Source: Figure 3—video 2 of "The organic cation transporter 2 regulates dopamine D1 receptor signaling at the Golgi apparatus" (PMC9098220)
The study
The authors use fluorescent nanobody biosensors in living cells to ask where in the cell D1DR becomes active, and whether OCT2, a dopamine transporter, matters for this.

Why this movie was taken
It is the transporter-inhibitor test in cultured primary mouse striatal medium spiny neurons. The cells were pretreated with 100 μM imipramine (used to inhibit OCT2; 15 min in the matching figure), then given 10 μM dopamine (membrane-impermeant) and then 10 μM SKF81297 (a membrane-permeant D1DR agonist). Left panel, magenta: Snap-tagged D1DR. Right panel, cyan: Nb6B9-GFP, a nanobody that binds D1DR only in its active conformation. There is no Golgi marker channel. Spinning disk confocal; the printed clock runs from -60 to 2060 s, about 20 s per step. The times of drug addition are not stated for the movie; zero is presumably the dopamine addition. The scale bar is probably 10 μm, as in the matching figure.

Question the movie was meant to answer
With OCT2 inhibited, does the nanobody's distribution relative to the receptor change after each agonist, and if so where and when?

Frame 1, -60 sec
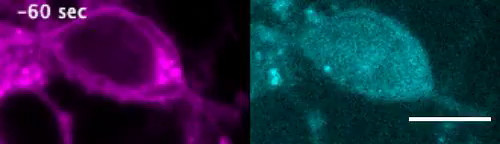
This striatal medium spiny neuron carries D1DR, a Gs-coupled receptor that raises cAMP when dopamine binds. The receptor occupies the cell edge and a thin cytoplasmic shell around a large nucleus, which excludes it. It is concentrated in a lumpy cluster between the nucleus and one end of the soma, near where a process seems to leave. That is probably Golgi, although without a marker endosomes or other secretory compartments remain possible.

Nb6B9-GFP, made in the cytosol, can bind the cytoplasmic face of active D1DR on any membrane, so its local enrichment would report activation there. Dopamine reaches surface receptors directly, but needs a transporter such as OCT2 to reach receptors facing an internal lumen. With imipramine inhibiting OCT2, dopamine should therefore activate surface but not internal receptors, whereas SKF81297 should reach both by crossing membranes. Imipramine also blocks other transporters, so it is not a test of OCT2 alone.

At present the receptors appear largely inactive: the nanobody spreads through cytoplasm and nucleus, small enough to pass nuclear pores, with no clear enrichment at the surface or over the receptor cluster. The isolated nanobody spot at the opposite side of the soma has no obvious receptor counterpart, so it may be an aggregate and is a poor readout of activation.

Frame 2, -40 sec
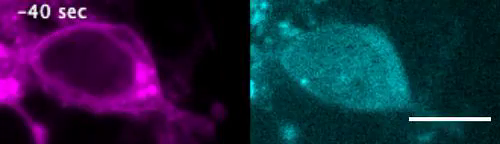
D1DR still appears mostly inactive, as expected before agonist: Nb6B9-GFP stays spread through cytoplasm and nucleus, with no rim at the surface. It is not perfectly even, however. Nanobody over the receptor cluster is about 30% higher than in the nucleus and about 20% higher than in the cytoplasm beside it, without clearly reproducing the lumps. This could be thicker cytoplasm at that end or a little basal receptor activity, so later recruitment must be judged against this slight excess.

The neuron and its neighbours shift together by about 2.5 μm, so this is probably stage or sample movement, perhaps with a small focus change, rather than the cell migrating. The cluster keeps its place between the nucleus and the process-bearing end. Its lumps look slightly rearranged, which could be membrane traffic but is equally explained by a different optical slice.

The lone nanobody spot travels with the soma and still lacks a clear receptor partner. It is thus a feature present before dopamine, and later brightness there alone should not be read as receptor activation.

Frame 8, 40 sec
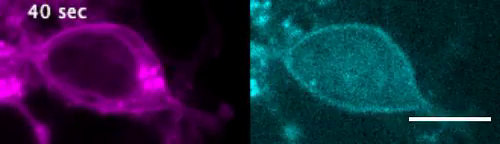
Dopamine, marked on the movie at 0 s, has activated D1DR at the cell surface. Nb6B9-GFP, with no rim at -20 s, outlines the soma in the first dopamine frame, about 1.4-1.6 times brighter at the edge than just inside, and still does at 40 s, reaching the base of the process. Recruitment therefore takes no more than about one 20 s step, as expected if dopamine binds receptors facing the medium and cytosolic nanobody diffuses to their newly exposed inner face. D1DR was already at this edge and shows no lasting gain, so its conformation has changed rather than its amount.

At the same moment nanobody leaves the cytoplasm over the internal receptor cluster, falling by about a third from -20 to 0 s, while the nucleus dims more slowly. The rim probably draws down free nanobody, and any basal binding on the cluster would be lost with it, though a small focus shift could contribute.

The dense receptor cluster thus gathers no visible nanobody yet. In the companion movie of an uninhibited medium spiny neuron, the internal pool also empties first and refills only over the next two minutes. The absence here at 40 s therefore cannot yet be credited to imipramine.

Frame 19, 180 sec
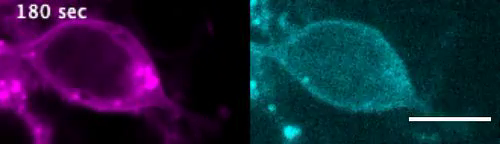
The internal D1DR pool begins to recruit Nb6B9-GFP under dopamine, despite imipramine. Nanobody over the receptor cluster rises from about 80 s and is some 35% brighter by 180 s than at 40 s, and its fine pattern, which bore no relation to the receptor lumps at 40 s, comes to follow them by 140-180 s. The cluster itself gains no receptor and keeps rearranging. Thicker cytoplasm in the optical slice alone would not explain this, because the cytoplasm at the opposite end of the soma does not brighten. Some dopamine has therefore probably reached internal receptors through incompletely blocked OCT2 or another route, or endosomes have carried active receptor there from the surface.

Dopamine also keeps D1DR active at the surface: the rim holds its brightness through 180 s. It looks less distinct near the cluster mainly because the cytoplasm behind it brightens. The nucleus meanwhile dims by about 30%, as expected if bound nanobody is drawn from the free pool, although bleaching or focus could add to this.

Small D1DR puncta stand out along the soma margin by 160-180 s. They may be endosomes carrying internalized receptor, but similar spots were present earlier, and they have no clear nanobody partners.

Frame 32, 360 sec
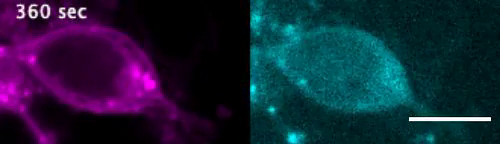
Dopamine's activation of the internal D1DR pool reaches its peak. Nb6B9-GFP over the receptor cluster climbs from 180 s to 260-340 s, when it is about 2.4 times the nuclear level, and its brightest foci lie on the brightest receptor lumps. The clearly enriched area covers about 5-6 square μm before shrinking by 360 s to a weaker haze. The cluster separates into lumps without gaining receptor, so the change is most likely in conformation. Cytoplasm at the opposite pole brightens only slightly, so a thicker slice can explain little of it.

Imipramine has therefore not kept dopamine's effect wholly outside. Incomplete block, a transporter it does not block, or active receptor carried in by endosomes could each explain this. In the companion movie of an uninhibited neuron, internal recruitment is similar in relative strength but lasts several minutes longer, which would fit imipramine limiting rather than preventing entry.

Active D1DR becomes harder to detect at the surface over the same interval: the rim fades from about 200 s and is nearly lost in the cytoplasm by 320-360 s, although receptor still lines the soma. Desensitization, with arrestin competing for the nanobody's site, internalization, or nanobody drawn to internal membranes could contribute, as could a focus change.

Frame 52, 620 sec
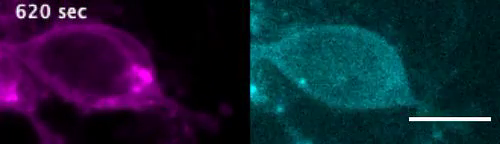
The internal D1DR response to dopamine subsides. Nb6B9-GFP over the receptor cluster stays raised but below its peak at 380-420 s, brightens again briefly on the lumps at 480 s, and by 540-620 s has lost most of the gain, leaving about 1.6 times the nuclear level. Dense receptor remains, so loss of receptor does not explain the fall. Dopamine may no longer be reaching these membranes as imipramine limits further entry and cytosolic dopamine is broken down, or the receptors may be desensitizing. Recruitment in the uninhibited companion neuron is still near its maximum about eight minutes after its surface response, which favours a shortened supply here, though one cell of each kind cannot settle it.

Active D1DR at the surface is lowest at about 320-480 s, then shows faintly again: by 560-620 s the nanobody traces the lower margin and parts of the upper one. Receptor lines the surface throughout. Desensitization with partial recovery, or focus drift, would both fit.

The cluster's lumps, clearly separate at 440 s, gather into a compact mass with a smaller lump beside it, through membrane movement or a changed optical slice. No new nanobody recruitment suggests a response to SKF81297.

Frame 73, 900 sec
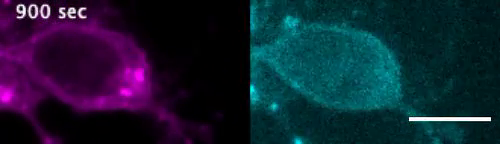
Active D1DR at the surface stays weak and patchy. Nb6B9-GFP, faint at the edge at 620 s, outlines the lower margin best at 840-860 s and parts of the cluster-bearing end by 900 s, while the upper margin is barely distinct for much of the interval. The outline is much weaker than just after dopamine. Some surface receptor therefore probably remains active or has resensitized, so the earlier fading need not have been lasting desensitization. A focus shift could also sharpen one edge and blur another; the lone nanobody spot, which I called persistent, comes and goes from 660 s and is barely visible by 900 s, so the optical slice has probably changed.

The internal receptor cluster gradually opens into a main mass and a distinct lump nearer the soma base, through membrane movement or that same slice change. Nanobody over it stays low and nearly steady, well below its level at 260-340 s although still higher than in the nucleus. A residue of active internal receptor may persist, but there is no strong recruitment of the kind expected from membrane-permeant SKF81297, and the faint rim alone cannot tell us whether it has been added.

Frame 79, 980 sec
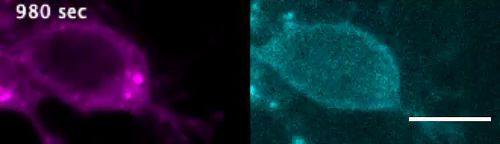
Active D1DR remains detectable at the surface, with little real change over these 80 s. Nb6B9-GFP still traces the soma edge in every frame and is slightly crisper along the upper margin by 940-980 s. The rim's persistence makes a chance focus effect at 900 s less likely, so some surface receptors probably remain bound to dopamine in their active conformation, or have regained it. The gain is too small and gradual to identify a new agonist.

The internal D1DR pool keeps remodelling: its two main lumps draw closer by 940-960 s, and the larger is smaller and rounder at 980 s. That could be Golgi or endosomal membranes moving, or part of the cluster leaving the optical slice, rather than receptor being lost.

The nanobody excess remaining over this pool does not build; if anything it weakens by 980 s, when it scarcely follows the receptor lumps. Dopamine is therefore no longer holding much of the densest internal receptor active, after its response earlier in the movie, and there is no sign yet of an SKF81297 response.

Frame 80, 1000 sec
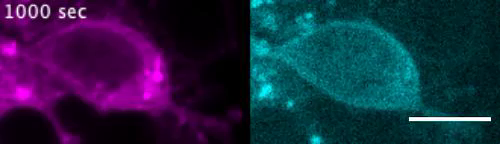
The internal D1DR pool shows no new response that can be trusted. Nb6B9-GFP is slightly enriched between the nucleus and the cluster-bearing edge, with a faint patch near the brightest receptor lump, but it is no stronger there than it was between 540 and 960 s. Membrane-permeant SKF81297 should act here once added, because it does not need OCT2 to reach receptors facing an internal lumen, so this region is the one to watch.

The neuron and its neighbours jump together by about 2 μm, so the dish or stage has moved, possibly during drug handling. D1DR also looks brighter at the surface, in the cytoplasm and in the cluster, whose main lump is now elongated. So broad a gain within 20 s, with no rise of nanobody in the nucleus, points to a changed focal plane or imaging setting rather than new receptor. The slow dimming of receptor before it may therefore owe something to focus drift too, rather than to loss from the surface.

Nanobody still lines the surface, so some receptors there remain active.

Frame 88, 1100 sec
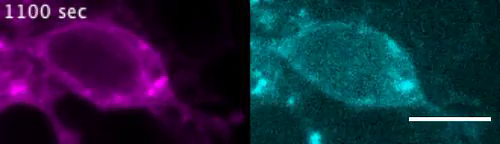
SKF81297, marked on the movie at 1040 s, activates the internal D1DR pool again. Nb6B9-GFP over the cluster, unchanged at 1040 s, rises by about a quarter at 1060 s, forms a clear patch by 1080 s, and by 1100 s has a bright focus that coincides with the compact receptor lump. A second focus matches a smaller receptor spot along the soma margin. The cluster shrinks and condenses rather than gaining receptor, so the nanobody rise most likely reports a change in conformation. It becomes visible within about one 20 s step of the marked addition and grows through 60 s. Dopamine's internal response took some 80 s to appear and about four minutes to peak, as expected if SKF81297 crosses membranes directly and dopamine enters slowly.

These receptors were therefore competent and within the nanobody's reach when dopamine's response had faded. Their quiet between about 540 and 1040 s fits too little dopamine reaching them with transport inhibited, and argues against lasting desensitization. Differing agonist strength remains a caveat, as does the change of optical slice at 1000 s. The surface rim persists without clear strengthening.

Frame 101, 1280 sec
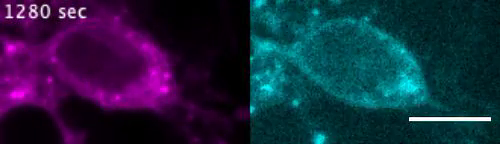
SKF81297 keeps the internal D1DR pool active: Nb6B9-GFP stays enriched over the cluster in every frame from 1100 to 1280 s, so this is a sustained response rather than a brief flash. The focus at 1100 s broadens into a patch filling much of the cytoplasm between nucleus and soma edge, the clearly enriched area roughly doubling to about 15 square μm by 1180 s and then levelling off. More of the internal membrane now probably holds active receptor than at dopamine's peak, when the area was about 5-6 square μm. The nucleus dims slightly as the patch grows, which fits nanobody being drawn from the free pool.

The receptor-bearing membranes remodel meanwhile. The compact lump splits into separate puncta by 1120-1160 s, lines up as a column beside the nucleus at 1200-1240 s, then loosens into dimmer spots at 1280 s. Nanobody stays over this region throughout but blurs the individual lumps. Receptor haze also spreads under a smaller-looking nucleus, so a changed optical slice probably widens both signals somewhat.

Nanobody still outlines parts of the surface. Without a Golgi marker, some of the internal signal could come from endosomes carrying active receptor from the surface.

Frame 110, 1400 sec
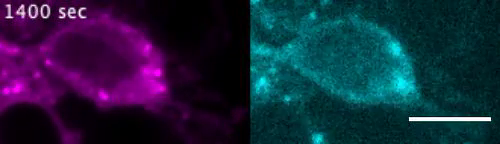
SKF81297 keeps the internal D1DR pool active about six minutes after addition. Nb6B9-GFP stays enriched over the cluster throughout. It forms a broad patch at 1300-1380 s and gathers briefly into a more compact focus among the receptor lumps at 1400 s, with only a slight loss of enriched area. That narrowing may be membrane rearrangement or an optical-slice change, so it does not by itself show deactivation.

Active receptor also persists on membranes away from the cluster. The D1DR spot along the soma margin, which acquired a nanobody partner at about 1080-1100 s, keeps one on and off through this interval and is bright again at 1400 s. Another receptor spot, on the opposite margin, brightens by 1360 s, but it recruits little nanobody. These could be endosomes carrying receptor activated at the surface, small secretory carriers or local membrane clusters. Marginal activity is therefore weaker evidence for SKF81297 entry than the cluster's response.

The surface rim looks softer by 1400 s although receptor remains there; desensitization or focus drift could explain this.

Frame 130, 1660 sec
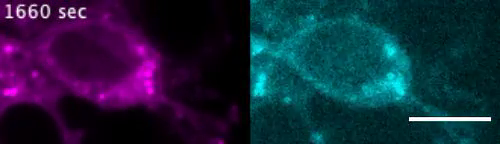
SKF81297 keeps the internal D1DR pool active about ten minutes after addition: Nb6B9-GFP never leaves the cytoplasm between nucleus and process base. The compact focus at 1400 s spreads into a wedge by 1440-1520 s, then breaks up and is brightest near the soma edge at 1660 s. This back-and-forth argues against the earlier narrowing being deactivation.

The receptor-bearing membranes regroup: scattered puncta at 1440-1480 s give way to larger lumps by 1620 s, then a column at 1660 s that nanobody partly matches. At 1480 s, however, nanobody fills the diffuse receptor region more than the brightest puncta, so receptor density alone does not set the signal. Fine Golgi membranes, small vesicles or unresolved lumps could explain this.

The marginal D1DR spot keeps its nanobody partner throughout, so it is a lasting active site, perhaps an endosome. The surface rim sharpens again by 1440-1480 s, making lasting desensitization less likely. The process becomes clearer in both channels, pointing to a changed optical slice.

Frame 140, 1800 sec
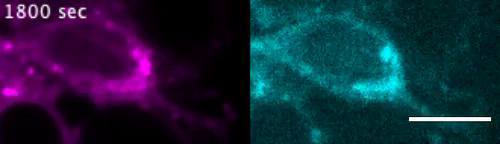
SKF81297 still holds internal D1DR active nearly 13 minutes after addition, with no sign of decay. Nb6B9-GFP, a wedge brightest near the soma edge at 1660 s, extends by 1700 s into a band beneath the nucleus and stays there through 1800 s, as the brightest part of the signal roughly doubles in area. The band follows diffuse receptor running inward from the process base, so active receptor probably sits on an extended membrane system. By 1800 s its outer end also turns up along the soma edge toward the marginal spot, so the two are joined by a dimmer bridge. The ribbon-like shape would suit Golgi, but many unresolved endosomes could look similar.

The densest receptor lumps behave differently. Those along the edge merge into one large mass by 1800 s as the lowest lump disappears. This mass lies on the bridge, yet nanobody there is weaker than on the band or the marginal spot. This strengthens the earlier mismatch: some dense receptor may be inactive or hidden from cytosolic nanobody, perhaps in late endosomes or lysosomes.

The marginal spot keeps its receptor partner and stays about as bright throughout, so it remains a lasting active site. Only parts of the surface rim can be made out, with little change.

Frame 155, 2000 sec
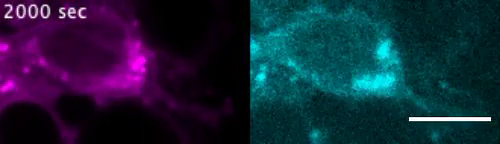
SKF81297 keeps internal D1DR active 16 minutes after addition, nearly as long as dopamine alone was present, and the response still shows no decay. Nb6B9-GFP holds its band beneath the nucleus throughout, then by 2000 s condenses into a brighter, more compact bar. The marginal site elongates; it dims at times between 1840 and 1980 s, then regains roughly its 1800 s brightness. The receptor beneath the bar stays diffuse without a matching gain, so more of it may be active, although membrane compaction or a changed optical slice could also concentrate the signal.

Dense receptor lumps are not all silent, which qualifies my last note: the lowest lump reappears at 1840-1880 s and coincides with the band's brightest nanobody. The largest mass still recruits less and breaks into smaller lumps by 2000 s, lying in the gap between bar and marginal site, where the nanobody bridge is now weaker than at 1800 s. The dense mass and the strongly recruiting membranes are perhaps different compartments, such as late endosomes and Golgi.

The surface rim softens by 2000 s, through desensitization, nanobody being drawn to internal membranes, or focus.

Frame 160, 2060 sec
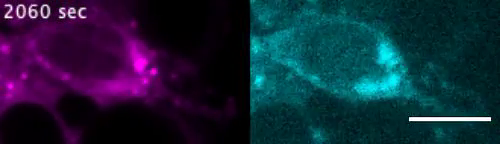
SKF81297 keeps internal D1DR active to the end, 17 minutes after addition. Over a similar time, dopamine produced only a smaller internal signal that peaked at four to six minutes and faded. Nb6B9-GFP stays on the band beneath the nucleus and the marginal site. At 2020-2040 s the band's outer end again turns up towards that site, restoring the bridge that had weakened at 2000 s, and it loosens slightly by 2060 s. This nearly continuous arc around the nucleus was already present at 1800-1940 s, so it is a recurring arrangement rather than a new one. Band and marginal site may thus belong to one ribbon-like Golgi, though clustered endosomes could look alike.

The largest receptor mass rounds up by 2040 s while two puncta become distinct beside it, through membrane movement or fission. The lower punctum coincides with the upturned nanobody band; the outer one recruits little, so activity still does not simply follow receptor density.

The surface rim is a little easier to see, so its softening at 2000 s was not lasting deactivation. In this cell, imipramine did not confine dopamine's effect to the surface, but the internal effect was brief and weaker than with SKF81297. Without a Golgi marker or a more selective inhibitor, OCT2's role and the compartment remain unproven.

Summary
D1DR is made on internal membranes and delivered to the surface, so one neuron holds receptor facing the medium and receptor facing internal lumens. Cytosolic Nb6B9-GFP can report active receptor in either place. Before agonist (-60 to -20 s) the nanobody filled cytoplasm and nucleus, with only a slight excess over dense receptor beside the nucleus. Dopamine (marked at 0 s) recruited it to the surface within about one 20 s step, while the internal cluster emptied. From about 80 s nanobody gathered over the cluster, matched its lumps by 140-180 s, peaked at 260-340 s, and lost most of the gain by 540-620 s. The rim faded from 200 s, was weakest at 320-480 s, and partly returned. After SKF81297 (marked at 1040 s), nanobody rose over the cluster from 1060 s, spread until about 1180 s, and persisted. It formed a band beneath the nucleus by 1700 s, joined to a marginal site in an arc from about 1800 s. Receptor-bearing membranes rearranged throughout, and optical-slice shifts, notably at 1000 s, probably contributed to some changes.

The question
Yes, the distribution changes after each agonist. With imipramine present, dopamine moved nanobody to surface D1DR at once, then transiently to the internal cluster. At the peak, densest receptor held about 2.4 times the nuclear level, and the enriched area was 5-6 square μm. SKF81297 recruited more and for longer: about 3-3.8 times the nuclear level and 15-21 square μm, until 2060 s. Internal activation by dopamine was thus not abolished in this cell. Companion movies help: an uninhibited neuron keeps near-maximal internal recruitment for about five minutes and declines slowly, while an imipramine-treated HeLa cell shows a smaller transient at its marked Golgi before a strong SKF81297 response. This fits imipramine limiting dopamine entry without blocking it fully. OCT2's role stays only partly tested: these are single cells, imipramine has other targets, agonist strength may differ, and Golgi is unmarked here.

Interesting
1. Dopamine reached internal receptor briefly despite imipramine. Incomplete block, another transporter, or endosomes carrying active receptor could explain the delay, and failing supply or desensitization the fade; the prompt SKF81297 response argues against lasting desensitization. Fairly sure of the transient, unsure of the route; repeat with OCT2 knockdown, an endocytosis blocker and a Golgi marker.

2. After SKF81297, receptor density does not predict activity. The largest receptor mass recruited less nanobody than the diffuse band (1800, 2000 s), whereas under dopamine (260-340 s) nanobody followed the dense lumps. Dense lumps may by then be late endosomes or lysosomes hiding receptor from the cytosol. Moderately sure of the mismatch, unsure of its cause; co-image Golgi and lysosome markers in z-stacks.

3. Internal activity persisted without decay for 17 minutes of SKF81297 but faded within about ten of dopamine. SKF81297 may accumulate while dopamine is broken down or kept out, or the nanobody itself may hold receptors active and exclude arrestin. Fairly sure of the difference, unsure of mechanism. Add a membrane-permeant antagonist, vary nanobody expression, and measure cAMP near Golgi without nanobody.

